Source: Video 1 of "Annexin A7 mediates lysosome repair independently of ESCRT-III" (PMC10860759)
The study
The authors damage lysosomes in cultured human cells with LLOMe, a compound converted to a membrane-damaging form inside endolysosomes, and test whether the calcium- and phospholipid-binding protein Annexin A7 (ANXA7) takes part in the response.

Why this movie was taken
It is the control siRNA condition of a comparison with cells depleted of ALG-2, a partner of ANXA7 in plasma membrane repair. MCF7 breast cancer cells transiently co-express EGFP-galectin-3 (green by its tag; a marker of leaky lysosomes) and ANXA7-mRFP (red by its tag). Single panel, live spinning-disk confocal; LLOMe (5 mM) is added after the first frame. The clock runs from 0 to 21.666 min; frame intervals are uneven (stated rates 1, 2, 6, then 2 frames per min). Scale bar 10 µm.

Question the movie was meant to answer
Does the distribution of either protein change after LLOMe, and if so when, where, and how do the two compare?

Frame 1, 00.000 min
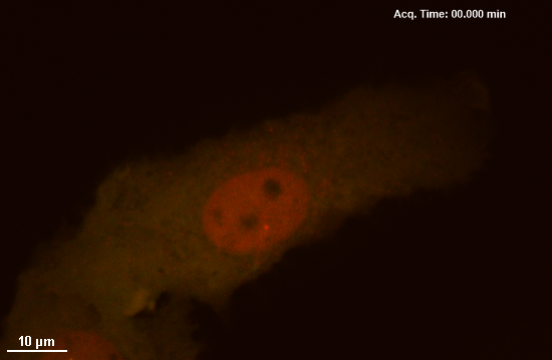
Before LLOMe, these MCF7 cells keep both reporters largely soluble, as expected if their lysosomes are intact. Lysosomes normally confine acid, hydrolases and a sugar-coated inner membrane face. Galectin-3, a cytosolic lectin, cannot reach those lumenal β-galactosides unless the membrane opens, so EGFP-galectin-3 puncta would report holes large enough to admit a protein. ANXA7 binds acidic phospholipids when calcium rises, and a leaking lysosome, itself a calcium store, could supply that signal locally. LLOMe is processed by cathepsin C inside endolysosomes into membrane-damaging polymers, so the experiment asks whether ANXA7 moves to injured lysosomes, and whether before or after galectin-3 enters.

At rest, EGFP-galectin-3 fills cytoplasm and nucleoplasm about equally, sparing the nucleoli, with no clear puncta and so no sign of leaky lysosomes. ANXA7-mRFP is also spread through the cytoplasm but concentrates in the nucleoplasm; the neighbour's partly visible nucleus shows the same enrichment. One bright ANXA7 spot over the nucleus and faint specks around it already exist, perhaps small aggregates of overexpressed protein or vesicle-bound pools, so later puncta must be judged against them. The brighter patch at the lower cell margin, containing both proteins, is probably a thicker membrane fold. Lysosomes are unlabelled, so their positions can only be inferred.

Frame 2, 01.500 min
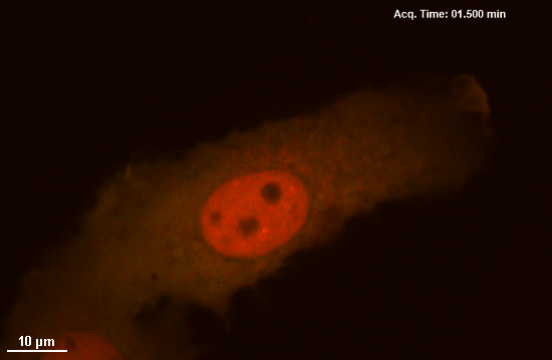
The lysosomes show no general protein-sized leak in the first minute and a half: EGFP-galectin-3 stays diffuse through the cytoplasm. That fits a lag while LLOMe enters endolysosomes and cathepsin C converts it, although smaller holes that pass calcium or protons would be invisible to this reporter.

One site differs. The bright ANXA7 spot over the nucleus, present before LLOMe, now also holds a distinct EGFP-galectin-3 focus beside a nucleolus, while the fainter nucleoplasmic ANXA7 foci do not. It may be an aggregate of both overexpressed proteins brought into better focus, or an early injured vesicle lying against the nucleus; a single spot cannot decide.

ANXA7-mRFP has not clearly moved to lysosomes elsewhere. Its faint specks beside the nucleus make a slightly more textured cytoplasm, but specks were there before treatment, so this is at most a hint of early binding. The nucleoplasm looks brighter in ANXA7, in the neighbour too; because the nuclear rim and nucleoli also sharpen, a focus shift around LLOMe addition probably explains much of this, though some nuclear entry cannot be excluded.

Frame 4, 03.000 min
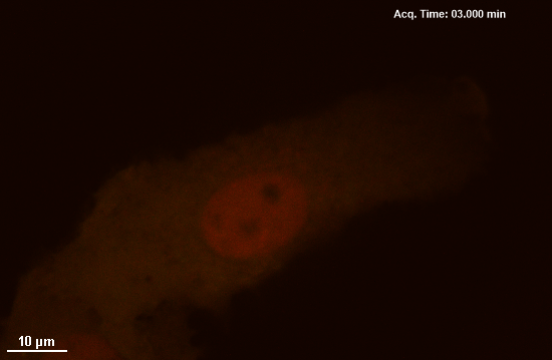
The lysosomes still show no general protein-sized leak by 3 min. EGFP-galectin-3 remains diffuse through the cytoplasm at 2 min and at 3 min, so the lag after LLOMe continues, though faint puncta could be missed in the latest view. The one exception, the galectin-3 focus sharing the ANXA7 spot over the nucleus, persists at 2 min and has not multiplied.

ANXA7-mRFP has not detectably moved to lysosomes. At 2 min its fine specks beside the nucleus look much as they did at 1.5 min, which weakens the earlier hint of progressive binding. By 3 min the specks and the spot over the nucleus fade as both reporters dim, in the neighbour's nucleus too. The dimming is strongest at the far tip and absent where the main cell thins toward its neighbour, edges and nucleoli blur together, and the fine lower-margin protrusions vanish, so a focus shift is the likeliest cause. Release of bound ANXA7 or its exit from the nucleus cannot be inferred. Plasma membrane rupture could drain soluble proteins, but it would not explain the blurring or the spared region. ANXA7 is still nuclear-enriched and both cells keep their general shape.

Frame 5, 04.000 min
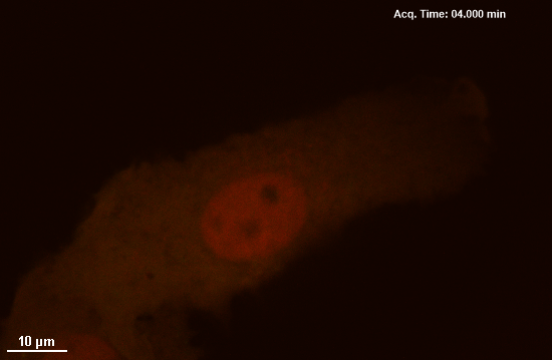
The lysosomes still show no protein-sized leak at 4 min: EGFP-galectin-3 stays diffuse, without puncta, and ANXA7-mRFP has gathered on no recognisable vesicles. At most a few faint ANXA7 specks lie beside the nucleus, no stronger than those present before LLOMe. Either the drug is still being taken up and converted, or the first holes pass only ions and have not yet drawn enough ANXA7 to stand out from the soluble pool.

ANXA7 in the nucleoplasm looks slightly brighter, in the neighbour too, and the main nucleolus and a small cytoplasmic vacuole that excludes both proteins are crisper. This partial recovery supports refocusing as the cause of the earlier dimming and argues against soluble protein draining through a ruptured plasma membrane. The vacuole was already faintly visible at 3 min, so it is not evidence of newly swollen lysosomes. At the far tip, the fold now curves around a small dark space, probably continued ruffling.

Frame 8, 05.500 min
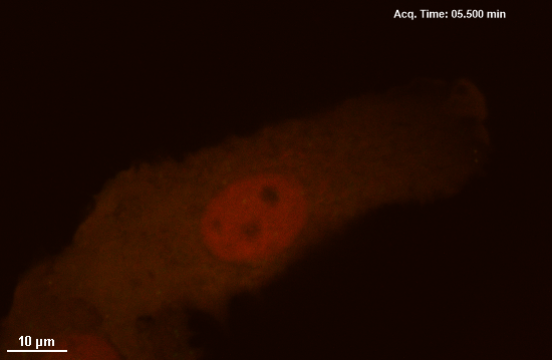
The first lysosomes are probably now developing holes large enough for proteins. After a lag of about 4.5 min, tiny EGFP-galectin-3 puncta appear: barely visible below the nucleus and in the neighbouring cell at 4.5 min, more definite at 5 min, and clearer and more numerous at 5.5 min. By then they also lie at the far tip, above the nucleus and toward the neighbour, as expected for scattered endolysosomes that accumulate active LLOMe product at different rates. Galectin-3 is probably binding exposed lumenal glycans there, while most of the protein remains diffuse. Two puncta overlie the nucleus and may be lysosomes just above or below it; neither sits at the early ANXA7 spot.

ANXA7-mRFP specks also stand out slightly more above and beside the nucleus, making the cytoplasm grainier. This could be early binding to calcium-leaking membranes, but similar specks existed before treatment and the nucleoli are sharper again, so focus may contribute. Two puncta at the far tip, where the soluble background is low, carry both reporters from their first appearance, an early hint that ANXA7 reaches injured lysosomes at about the same time as galectin-3. Nuclear ANXA7 is essentially unchanged.

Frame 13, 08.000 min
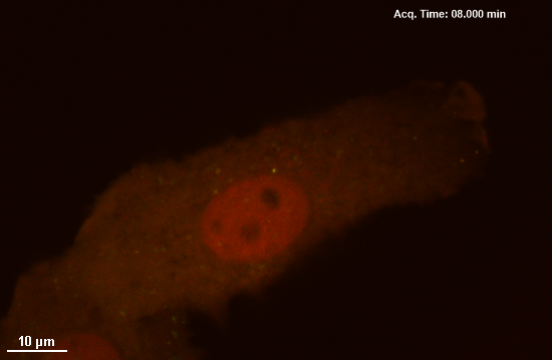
Lysosomes are now becoming leaky to proteins in growing numbers. From 6 to 8 min, bright EGFP-galectin-3 puncta roughly triple, beside the nucleus, below it and along the neighbour's edge, and the nucleoli stay about equally sharp, so refocusing is an unlikely main cause. A pair beside the upper nucleus, faint at 6 min, persists and brightens, as expected if galectin-3 keeps binding exposed lumenal glycans on the same organelles. A much brighter punctum appears above the nucleus only at 8 min, through rapid rupture or a damaged lysosome moving into the focal plane. The uneven onset suggests that lysosomes differ in drug load or resistance, while the large diffuse galectin-3 pool shows recruitment is still limited.

ANXA7-mRFP remains mostly nuclear and soluble, but it now clearly joins individual puncta. At the far tip, one of the early pair moves about 2 µm inward and roughly doubles its ANXA7 while its galectin-3 rises little, so it is ANXA7-rich from 6.5 to 8 min. The bright punctum above the nucleus carries both proteins from its first frame, and others look mainly galectin-3. ANXA7 can therefore run ahead of galectin-3 at some organelles, though broad precedence is not evident.

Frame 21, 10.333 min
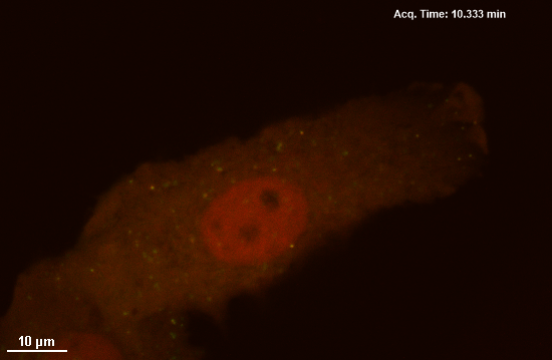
Lysosome permeabilisation is spreading through the cell, with more organelles now open to proteins. EGFP-galectin-3 puncta roughly double from 8 to 10.3 min, most clearly as a loose cluster on the neighbour-facing side of the nucleus and along the upper cell margin. The nucleoli stay similarly sharp, which argues against refocusing. Individual onsets look faster than the overall rise: a bright punctum is present at the lower nuclear edge by 9.5 min, and another near the upper margin, faint at 9.8 min, is bright by about 10.2 min. This could be abrupt rupture, although a vesicle moving into the focal plane would look similar.

These compact bright puncta carry signal from both reporters, strengthening the case that ANXA7 joins injured lysosomes, whereas many clustered puncta remain mainly galectin-3. The proportions differ between organelles. One at the upper margin beyond the nucleus, on the far-tip side, is ANXA7-rich from about 9 min and jumps 1 to 2 µm between frames, its two signals parting as it moves. The ANXA7-rich punctum at the far tip goes the other way, losing ANXA7 until the two reporters are about balanced by 9.7 min. The punctum prominent above the nucleus at 8 min dims, through protein loss or drift from focus, so repair cannot be inferred. Most ANXA7 remains soluble and nuclear-enriched.

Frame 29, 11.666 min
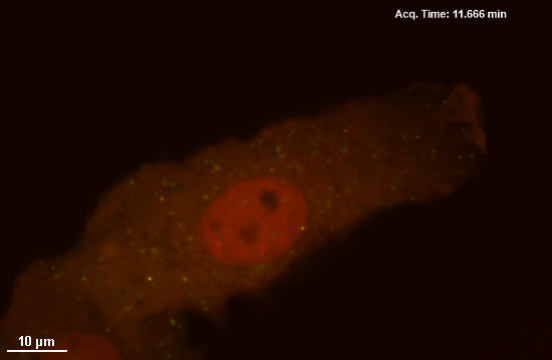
Permeabilisation keeps spreading: EGFP-galectin-3 puncta are now more numerous between the nucleus and the far tip, where they were sparse, as well as toward the neighbour. With the nucleoli equally sharp, lysosomes there have probably opened later, through slower drug loading or greater resistance, although some could have moved in.

At least some damaged organelles stay mobile. The bright punctum at the lower nuclear edge sits still until about 10.8 min, then travels roughly 3 µm along the nuclear rim within 20 s and stops again, a stop-and-go pattern suggesting motor transport along microtubules. Both reporters stay with it throughout, making chance overlap with soluble ANXA7-mRFP less likely. This mobility also weakens my earlier reading of sudden onsets as abrupt rupture.

On the neighbour-facing side, another doubly labelled punctum brightens from about 11 min. Many puncta remain mainly galectin-3, and ANXA7 is still largely soluble and nuclear-enriched, so its recruitment remains selective or brief.

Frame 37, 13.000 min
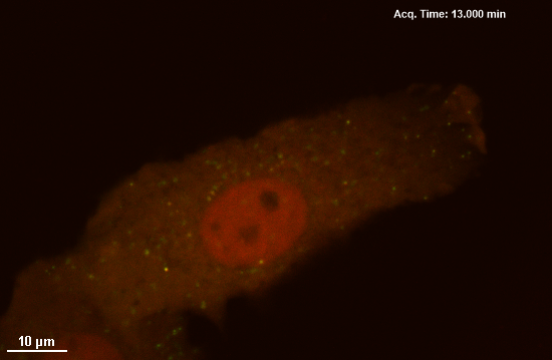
Damaged lysosomes are being carried around the cell while more become labelled. The punctum at the nuclear rim shifts only slightly until about 11.8 min, then reverses. It is caught halfway at 12.0 min, close to where it rested before its earlier move, and by 12.2 min lies about 8 µm away along the lower rim, where it stays put. This midway position supports a single organelle, averaging roughly 0.4 µm/s, fast enough to imply a motor. Lysosomes are known to move both ways on microtubules, driven by kinesin and dynein (PMC9452499), and this reversal suggests a damaged one still can.

The bright punctum on the neighbour-facing side also moves, by about 3 µm, then stops. Its two signals separate during the move and realign at rest, as expected if the channels are exposed sequentially, which supports ANXA7-mRFP and EGFP-galectin-3 sharing one carrier. Its ANXA7 keeps rising to 13 min while its galectin-3 has nearly levelled off, so here galectin-3 fills first and ANXA7 catches up.

Beside the upper nucleus, a short row of puncta carrying both reporters builds from about 12 min, through arrival or new rupture. Many puncta remain mainly galectin-3, and most ANXA7 is still soluble and nuclear.

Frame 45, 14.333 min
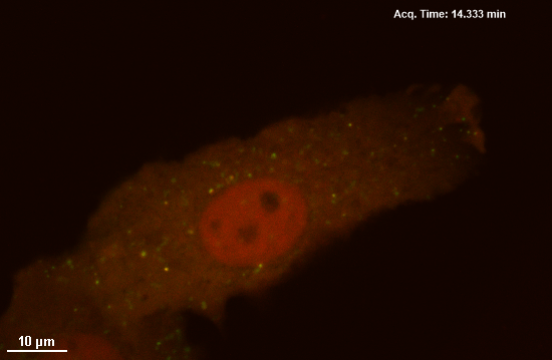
Damaged lysosomes beside the upper nucleus are regrouping, while the cell-wide rise in EGFP-galectin-3 puncta looks slower than before. The short row of doubly labelled puncta, still three or four separate spots at 13 to 13.2 min, draws down to about two by 13.5 min and to one main, brighter punctum by 14 to 14.3 min. Close clustering or fusion would explain this, but some organelles may instead have moved away or left focus, since other mixed puncta appear further along the upper nuclear margin from about 13.7 min. Dynein-driven gathering near the nucleus is a possible cause, not one the movie tests.

Two carriers persist. The bright neighbour-facing punctum stays put with both reporters. The one at the lower nuclear rim rests until about 13.2 min, then shuttles back and forth over about 2 µm between successive frames until 14 min, as if opposing motors were competing. ANXA7-mRFP therefore remains on some galectin-3-positive organelles for minutes, which weakens my suggestion of brief binding for these, though not for the many mainly galectin-3 puncta. Soluble ANXA7 is still abundant and nuclear-enriched.

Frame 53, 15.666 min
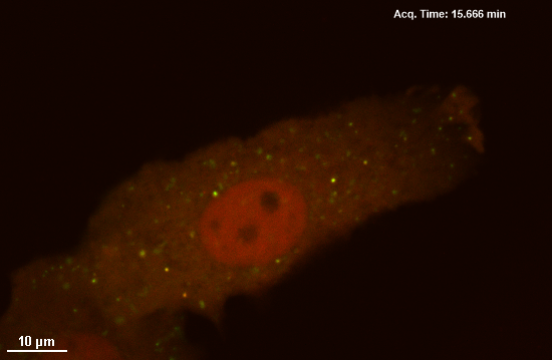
Lysosomal injury now shows mainly as changes at individual organelles, with no obvious cell-wide surge in puncta. On the far-tip side of the nucleus, a punctum carrying both reporters, richer in EGFP-galectin-3, appears within about 10 s at 14.5 min, brightens by 15 min and stays nearly fixed. Rapid opening followed by galectin-3 binding would fit, as would an already damaged lysosome arriving or rising into focus. Its two signals are not resolved in time, so neither protein clearly leads. A second, nearer the tip, flares mainly in galectin-3 at 15.2 min and then becomes more evenly mixed.

Transport continues: the lower nuclear-rim punctum moves roughly 3 µm by about 14.7 min, then stops. The punctum at the upper nuclear margin persists and ends compact and richer in galectin-3, perhaps through further lectin binding or replacement by another organelle. Separate mixed specks remain beside it, weakening my suggestion of fusion.

Near the lower margin the balance is opposite. A spot with little signal before 14.5 min more than doubles its ANXA7-mRFP between 14.7 and 15.7 min, while its weaker galectin-3 lags. That fits an injured lysosome where ANXA7 gathers faster than galectin-3 enters, though a mixed particle drifting into focus is possible. Nuclear ANXA7-mRFP is unchanged.

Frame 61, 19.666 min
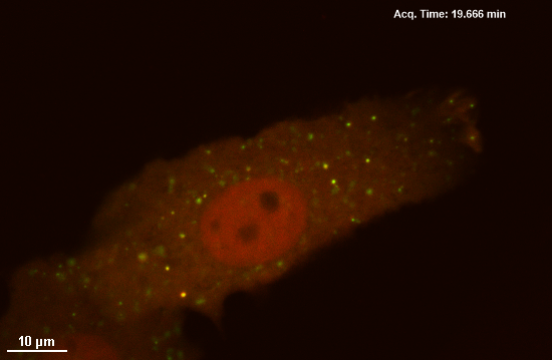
At one lysosome-like punctum, ANXA7 now builds up faster than galectin-3. On the far-tip side of the nucleus, a spot barely visible at 16.2 min is ANXA7-rich by 16.7 min. By 17.2 min its ANXA7-mRFP is nearly maximal, while its EGFP-galectin-3 has reached little more than a third of the level it attains at 19.2 min. It shifts only about 1 µm, so replacement by another organelle is possible but less likely. A small hole releasing calcium could recruit ANXA7 first, then widen enough to admit galectin-3, though calcium is not measured here. In HeLa cells, another damage sensor, TECPR1, likewise reaches LLOMe-injured lysosomes minutes before galectin-3 (PMC10481663).

The ANXA7-rich spot near the lower margin also gains galectin-3, making an inert ANXA7 aggregate unlikely. The second punctum on the far-tip side more than doubles its galectin-3 with a smaller rise in ANXA7. Two bright puncta appear along the upper margin, one by 16.7 min and one abruptly at 17.7 min, and persist. Both carry ANXA7 but are richer in galectin-3 from the start, so a visible ANXA7 lead is not universal. Most ANXA7-mRFP remains soluble and nuclear-enriched.

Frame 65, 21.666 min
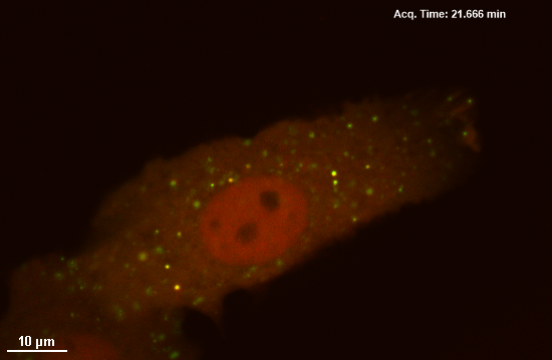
At the end of the movie, another lysosome-like punctum fills with both proteins together. Beside the upper nuclear margin, a faint spot appears at 21.2 min in both reporters and by 21.7 min has about doubled in each, almost without moving. It is somewhat ANXA7-rich compared with most puncta, but at 30 s spacing neither protein leads, and focus drift could contribute. The older spot near the lower margin shifts about 1.5 µm with both signals; its galectin-3 changes little and its ANXA7 is too bright to compare.

On the far-tip side, probably the same organelle that showed an ANXA7 lead earlier moves nearly 2 µm toward a galectin-3-rich neighbour by 20.7 min. Its two signals separate only while it moves, as sequential exposure predicts, and it grows richer in galectin-3, consistent with a hole that keeps admitting lectin. The pair stays resolved, so this is clustering without visible fusion.

Galectin-3 puncta persist cell-wide, giving no clear sign of repair. ANXA7 recruitment remains selective, with most still soluble and nuclear-enriched.

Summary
Intact lysosomes keep cytosolic galectin-3 away from their lumenal sugars. LLOMe is processed into membrane-damaging polymers inside them, and EGFP-galectin-3 puncta report holes wide enough for protein. At 0 min both reporters are largely soluble, with ANXA7-mRFP enriched in the nucleus and a few specks already present. For about 4 min no general protein-sized leak shows, probably while the drug is taken up and converted; one spot over the nucleus carries both proteins at 1.5 to 2 min and is ambiguous. The early dimming is best explained by focus. Galectin-3 puncta appear faintly at 4.5 min and clearly by 5.5 min, multiply through 10.3 min and spread toward the far tip by 11.7 min, so lysosomes open asynchronously. ANXA7 joins some from the start, visibly at the far tip from 5.5 min, and several doubly labelled organelles then move along the nucleus or cluster. A few puncta are ANXA7-rich before galectin-3 catches up, at 6.5 to 9.7 min and again from 14.7 to 19.2 min; elsewhere both rise together or galectin-3 leads. At 21.7 min many puncta remain, some broader and dimmer, with no clear repair; most ANXA7 is still soluble and nuclear-enriched.

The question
Mostly yes for where and when, only partly for order. EGFP-galectin-3 changes from diffuse at 0 and 4 min to punctate from 4.5 to 5.5 min, and stays scattered through the cytoplasm to 21.7 min. ANXA7-mRFP joins a subset of the same puncta: above local background on about half of detectable cytoplasmic galectin-3 puncta at 10 to 12 min and about a quarter at 21.7 min, where some 5% would be expected by chance, and on most of the brightest. Nearly every clear cytoplasmic ANXA7 punctum after 8 min carries galectin-3, and both signals travel together. Order varies. ANXA7 builds faster at a far-tip punctum (6 to 8 min), near the lower margin (14.7 to 15.7 min) and on the far-tip side (16.7 to 17.7 min). Both appear together at others, and ANXA7 catches up with galectin-3 on the neighbour-facing carrier. General ANXA7 precedence is not shown, because soluble ANXA7 and early specks can hide weak recruitment. With one main cell, no lysosome marker, no untreated control and no ALG-2-depleted comparison here, neither ALG-2 dependence nor repair is tested.

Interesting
First, some doubly labelled organelles remain mobile, moving 3 to 8 µm in stop-and-go runs between 10.8 and 12.2 min; one reverses along the nuclear rim and later shuttles over 2 µm. Damaged lysosomes may keep motors of both polarities. I am confident of the movement and fairly confident of identity, since the longest run is caught midway. LAMP1 labelling with faster imaging, plus nocodazole or dynein inhibition, would test it.

Second, ANXA7 content differs strongly among galectin-3 puncta, and its share falls with time at some and rises at others. Hole size, local calcium or damage age could set this. Confidence in the heterogeneity is high, in the cause low. Tracking single lysosomes with a lysosome-tethered calcium sensor, with and without BAPTA-AM, would separate these.

Third, several puncta at 21.7 min look broader and dimmer than the compact early ones, perhaps swollen lysosomes or unresolved clusters. The nucleus stays equally sharp, which argues against general defocus, but single organelles may lie out of plane, so confidence is low. Z-stacks with LAMP1 and a fluid-phase dextran, or correlative electron microscopy, would decide.

